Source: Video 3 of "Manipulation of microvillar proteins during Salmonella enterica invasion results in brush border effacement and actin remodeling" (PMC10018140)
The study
The authors infect cultured polarized epithelial cells with Salmonella enterica serovar Typhimurium, wild type or lacking injected effector proteins, and use live imaging, inhibitors and knockdowns to ask how the bacteria act on the host actin cytoskeleton and the apical surface, which normally carries microvilli.

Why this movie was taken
Myosin 1a is a motor protein of microvilli, and the authors wanted to know whether it is involved in invasion. MDCK cells (dog kidney epithelial line) were transfected with myosin 1a-eGFP (green) and β-actin-RFP (red) and infected with wild-type Salmonella. The caption says the bacteria are not visible. No inhibitor is mentioned. Single two-colour panel, spinning disc microscopy; whether it is a projection or one plane is not stated for this movie. The printed clock runs from 0:00:00 to 0:09:48 over 20 frames (about 31 s apart if evenly spaced); its zero relative to adding bacteria is not stated. Scale bar 10 µm.

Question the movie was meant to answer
Where are myosin 1a and actin in cells exposed to Salmonella, and does either distribution, or the cell surface, change over time?

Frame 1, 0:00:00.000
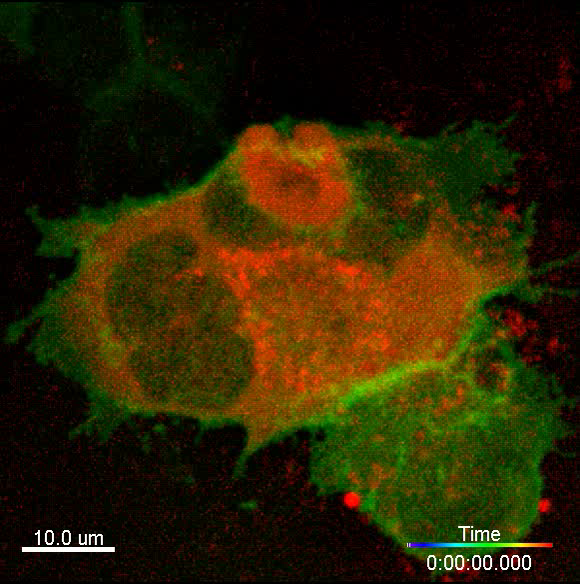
These are MDCK epithelial cells, which normally build an apical surface of microvilli: protrusions of bundled actin, with myosin 1a tethering the bundle to the overlying membrane (PMC2827561). Myosin 1a binds membrane lipids through its tail and actin through its motor. Salmonella injects effectors that activate Rho-family GTPases and drive actin assembly into ruffles. The experiment asks whether myosin 1a stays at the surface, joins invasion sites or leaves as actin is remodelled.

At this first time point, myosin 1a-eGFP outlines the cell margins, fine peripheral projections and especially the contact between the broad cell and a neighbour with little β-actin-RFP, consistent with membrane association. β-actin-RFP fills much of the broad cell's cytoplasm and spares dark rounded areas; the large two-lobed one is probably its nucleus. Expression differs between cells, so the neighbour's actin-poor look may reflect low reporter level.

The striking structure is a rounded body about 12 µm wide at the broad cell's free margin, carrying two lobes about 4 µm across and outlined by myosin 1a. Its β-actin-RFP stands out from thin, dark surroundings but is only about as strong as in the cell's central cytoplasm, and this reporter does not separate filaments from monomer; thickness alone could explain much of it. It could be an invasion ruffle or a rounded, blebbing cell; with bacteria unseen and infection time unknown, one frame cannot decide. Individual microvilli are not resolved.

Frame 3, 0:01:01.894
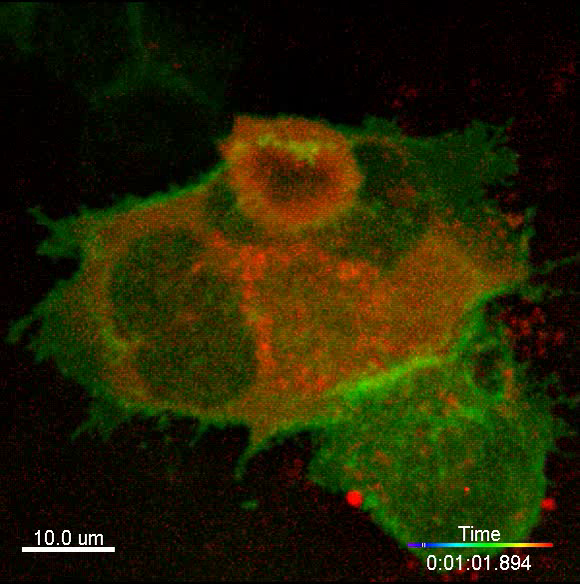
The actin-rich body is actively remodelling while the rest of the epithelium holds its shape. Within a minute it widens from about 12 to 15 µm. Its two lobes, still separate at 31 s, then join into one continuous cap with a pointed corner pushing past the cell margin. Actin becomes a ring as the actin-poor centre grows from about 4 to 7 µm across.

Outward spread with angular edges fits assembly-driven ruffling, probably through effector-activated Rac or Cdc42, somewhat better than smooth, pressure-driven blebs. The centre could be the hollow of a cup, but also the nucleus of a rounded cell or a changed focal level, so a blebbing cell is not excluded.

Myosin 1a stays with the structure: a band at the base of the lobes lengthens beneath the new cap, perhaps where folded membranes meet. It also persists at the cell contact and peripheral projections, so there is no sign of general loss from the surface.

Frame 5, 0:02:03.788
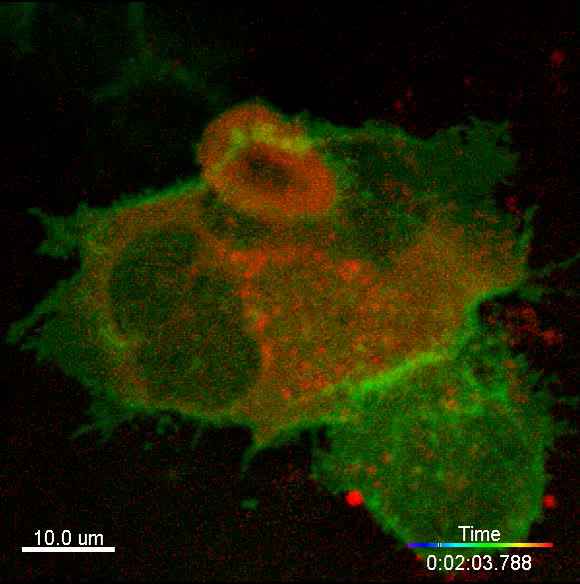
The rounded body begins to travel along the broad cell's free margin, pulling in on one side and pushing out on the other. By 1:32 the cap has withdrawn on the trailing side, leaving a smaller, peaked lobe. Over the next 31 s this lobe swells into a smooth dome about 9 to 10 µm across its base, beyond the cell margin. Both flanks of the body have now moved about 2.5 µm the same way in a minute, narrowing the actin-poor gap between it and the large probable nucleus. The ring becomes an oblique oval and its centre shrinks, so the cup-like widening did not continue.

I previously favoured ruffling; the smooth dome makes blebbing at least as likely. In other cells, blebs expand in 10 to 30 s, then rebuild a cortex and retract over 1 to 2 min (PMC4632591), a similar pace. An invasion ruffle remains possible.

Myosin 1a keeps its band at the lobe's base, now visibly continuous with the spread cell's margin, so it may mark that cell's edge beneath an overhanging lobe rather than recruitment to new actin.

Elsewhere, a β-actin-RFP spot about 3.5 µm wide flares at the broad cell's edge beside the contact at 1:32 and is gone by 2:04, probably a brief actin burst. Next to it, a myosin 1a-lined hollow in the RFP-poor neighbour shrinks sharply, as if closing.

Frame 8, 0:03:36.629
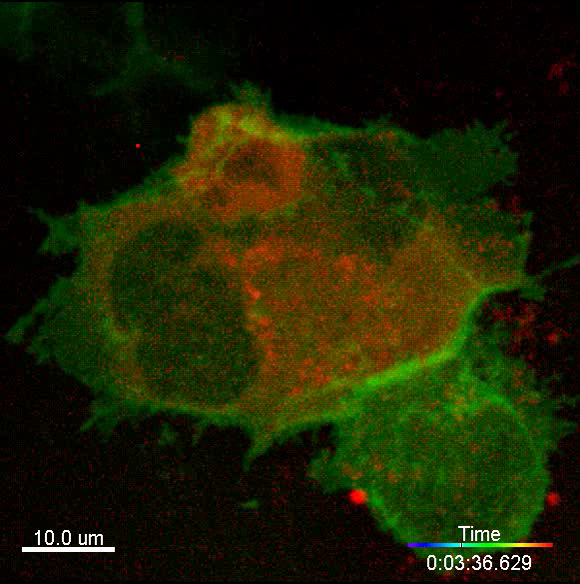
The rounded body keeps travelling along the margin while its smooth dome gives way to a folded front. The dome breaks into angular points by 2:34. By 3:36 the body's trailing side has drawn back about 2.5 to 3 µm and its leading side has advanced by a similar distance behind a ragged fringe, closing most of the actin-poor gap beside the probable nucleus. The place it leaves still holds β-actin-RFP at about half the level of the cell's centre, so the body exposes cytoplasm rather than a bare gap.

The body looks dimmer, but β-actin-RFP has faded in the whole broad cell, probably by bleaching. Relative to that cell's cytoplasm the body keeps its actin, so this looks like movement and reshaping, with no net disassembly to be seen.

The pointed, folded edge weakens my case for simple blebbing. It suits a ruffle whose assembly shifts sideways, but also a rounded cell beginning to spread.

Myosin 1a gathers in bright patches and thin strands across the leading lobe and in a new projection beyond it, where β-actin-RFP is faint. This suggests that it follows membrane folds more than bulk actin; overlapping membranes could also brighten these strands. At the contact it is retained, and the neighbour's hollow has nearly closed.

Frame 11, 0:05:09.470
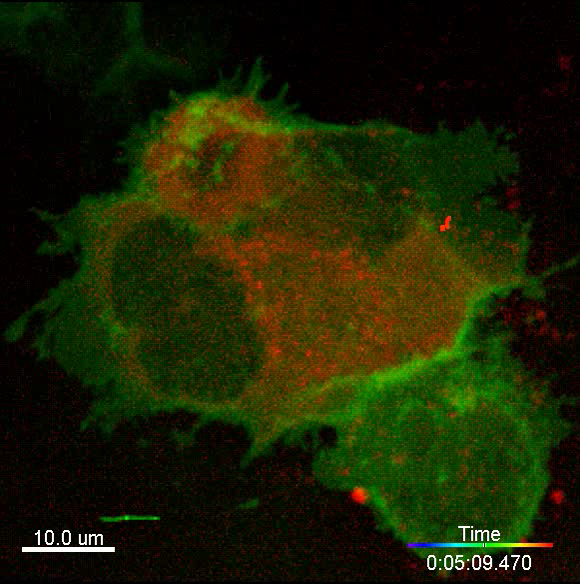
The rounded body moves on and its front now spreads over the free space beyond the margin. Its actin-filled leading edge advances about 3 to 5 µm while its trailing side follows, so it widens by only about 1 µm. Since the start it has travelled about 8 to 9 µm along the margin. Myosin 1a forms a thin skirt and finger-like projections, up to about 4 µm long, along the outer edge. Because the edge advances as they lengthen, these are more likely filopodia-like protrusions than retraction fibres. One carries clear β-actin-RFP at 4:38; the others probably contain actin bundles too thin to detect.

Inside, the actin-poor centre becomes an oblique cleft by 4:07, crossed by myosin 1a strands that persist, and the ring around it loosens. This suggests membrane folded into a hollow and weakens the nucleus reading, although folds above or below a nucleus could look the same. A spiky skirt suits a Salmonella ruffle, which in cultured cells mixes lamellipodial and filopodial parts (PMC7224572), but also a rounded cell respreading.

The area of bright myosin 1a patches behind the leading edge has nearly doubled since 3:36, while myosin 1a stays at margins and the cell contact. Local remodelling therefore gathers it without stripping it from the rest of the surface.

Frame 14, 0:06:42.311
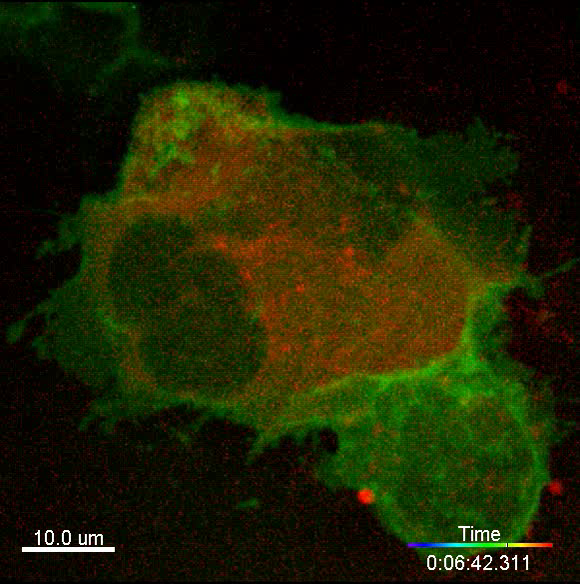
The travelling body stops being a ring as its actin spreads into the skirt ahead and the broad cell's cytoplasm behind. β-actin-RFP fills the former myosin 1a skirt, its outer limit advancing about 1 to 2.5 µm on the leading side, while the skirt's own edge moves little there. The finger-like projections dwindle to one prominent finger by 6:11, then a short stub. Some were probably engulfed as lamella filled between them, but the longest must have shortened, because the edge did not reach their former tips.

The ring and cleft fade into diffuse signal, suggesting that dense actin is dispersing; the loss of a dark centre further weakens the nucleus reading. Myosin 1a still marks the body's base: the arc beneath it breaks into fragments, but a line continues inward from the broad cell's margin. A separate respreading cell therefore remains possible beside a subsiding ruffle of the broad cell.

Myosin 1a persists over the lobe as patches and a coarse meshwork, probably folded membrane. At the contact its single band has parted into two lines 3 to 4 µm apart, extending a gap already present at one end; the strip between has intermediate β-actin-RFP, so the cells' thin edges may overlap. At the other end, the RFP-poor neighbour extends myosin 1a-bearing membrane into the adjoining gap.

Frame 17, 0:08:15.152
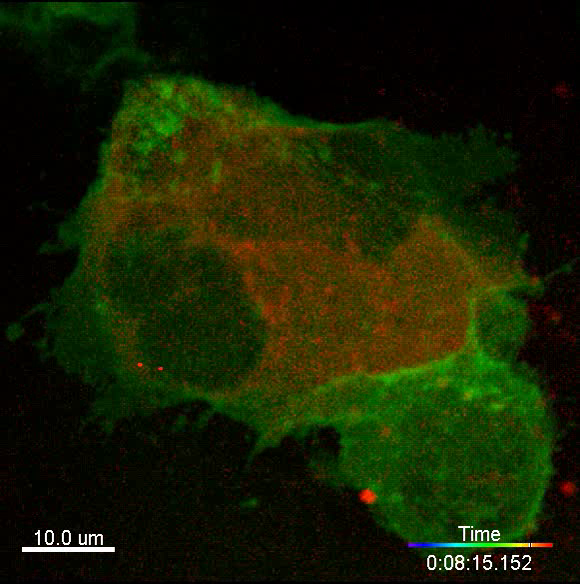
The former rounded body is flattening into a spread corner of the cell sheet. Its free edge advances steadily, by about 2 to 2.5 µm on the leading side, and the notches on either side fill in until the outline is almost straight and the last stub is gone. β-actin-RFP becomes more even there, and the brighter actin along the lobe's base fades. The corner falls from about 0.8 to 0.6 of the cytoplasmic level, so bleaching alone does not explain it; bulk actin is probably dispersing through a thinning lamella, although a focal shift could contribute. At the same time actin-containing cytoplasm begins to cover the near lobe of the probable nucleus.

A thin myosin 1a line still runs along the corner's base. It may be a fold left by a subsiding protrusion, or a boundary with a separate cell; neither reading shows that bacteria caused the change.

Myosin 1a is drawn into fewer, coarser patches within the flattened region, and a short rod about 2 µm long persists beside them. These are probably remaining folds or internalised membrane.

At the contact, the membrane that the RFP-poor neighbour pushed into the gap rounds into a lobe about 6 µm across outlined by myosin 1a, while this cell's thin fringe along its outer side withdraws. Myosin 1a shows no general loss from the surface.

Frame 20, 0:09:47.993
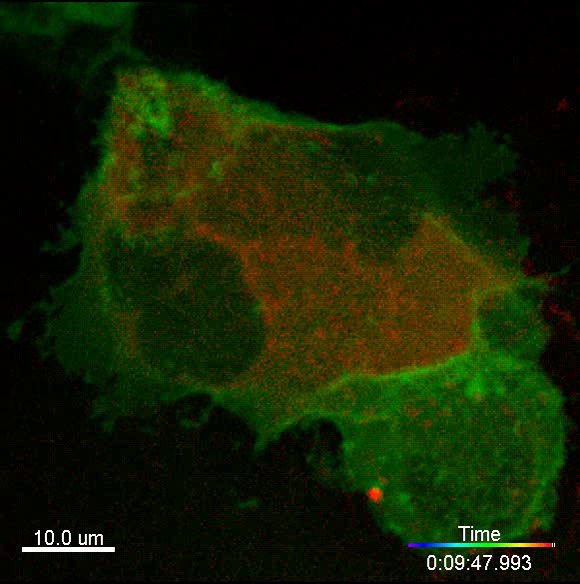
The spread corner is still remodelling. It advances only about 1 µm toward the faint neighbouring cell, slower than before, and β-actin-RFP becomes relatively stronger in a strip just inside its leading edge, as if actin were being reinforced there. Myosin 1a patches draw closer into the corner and the short rod shrinks, probably as membrane folds flatten or are internalised.

At the corner's base the myosin 1a line persists and reaches toward the rod, so that with scattered dots it almost outlines the corner. Below it, a small β-actin-RFP patch now covers part of the probable nucleus. Subsidence is incomplete, or this line is a border between overlapping cells; a focal shift could also have made it clearer.

The RFP-poor neighbour shifts outward, away from the small notch at the other end of the contact: its outer margin advances about 1 to 1.5 µm, its notch-side edge follows by almost 1 µm, and its lobe widens from 6 to nearly 8 µm. This probably reflects ordinary spreading or migration.

Myosin 1a remains at the contact and margins; the modest dimming of its band matches fading of the reporter elsewhere. Over these ten minutes it redistributes locally without general loss, but without visible bacteria or an uninfected comparison, neither a role in invasion nor microvillus loss can be judged.

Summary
Myosin 1a links plasma membrane to actin, while actin assembly and turnover reshape that membrane. In these MDCK cells, myosin 1a-eGFP marks margins, projections and the contact between cells; β-actin-RFP fills much of the broad cell's cytoplasm. Strong remodelling is local. At 0:00 a ring-like body with two lobes, outlined by myosin 1a, sits at the broad cell's edge. The lobes fuse by 1:02, partly retract by 1:32, and swell into a smooth dome at 2:04 as the body starts to travel along the margin, covering 8 to 9 µm by 5:09. Its front folds from 2:34, then spreads behind a myosin 1a-bearing skirt and finger-like protrusions (5:09). By 6:42 actin fills the skirt and the ring has dispersed; by 9:48 a flattened corner remains, with myosin 1a patches and a myosin 1a line at its base. Meanwhile the RFP-poor neighbour closes a hollow by about 3:36 and later pushes a lobe into the adjoining gap. A migrating, then subsiding ruffle fits, but the persistent base line means that a rounded, blebbing cell that respreads is not excluded.

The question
The movie answers this partly. Myosin 1a stays at margins and the cell contact from 0:00 to 9:48; the contact band dims by about a fifth, no more than eGFP fades elsewhere. It also gathers locally: bright patches at the moving body grow from about 2 to over 20 µm² by 6:11, then contract to about 15 µm². β-actin-RFP halves in the whole broad cell, probably by bleaching; relative to that, the body keeps its actin until about 5:40 and then disperses it. The surface clearly changes locally, from rounded protrusion to flat corner. With no visible bacteria, known infection time or uninfected control, the movie cannot show that Salmonella caused this or that myosin 1a aids invasion. In the paper's Lifeact movie, wild-type ruffles are also about 10 µm wide, sometimes ring-shaped around a hollow, so the form is compatible, but those carry visible bacteria. Microvilli are unresolved, so their loss cannot be judged.

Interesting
1. The body travels at roughly 1.7 µm per minute while keeping its ring (0:00 to 5:09), then becomes a corner further along the margin (9:48). Assembly may move sideways, with new sites replacing old ones, or a whole rounded cell may be crawling. The displacement is clear, the mechanism uncertain. Photoactivated actin would separate moving filaments from fresh assembly; labelled bacteria would test the link to invasion.

2. The myosin 1a skirt precedes detectable bulk actin (5:09 to 6:42). Myosin 1a may stabilise new membrane on sparse filaments, or the membrane may simply be too thin for β-actin-RFP to register. I am confident of the order, not of a role. A membrane marker, a sensitive F-actin probe and myosin 1a knockdown would test it.

3. The myosin 1a band at the contact, already paired at one end at 0:00, separates progressively into two lines 3 to 4 µm apart (clear by 6:42). The strip between holds intermediate β-actin-RFP, which suggests overlapping cells or a tilting junction. I am confident of the split, not of its cause. Z-stacks with differently labelled neighbours and a junction marker would distinguish these.

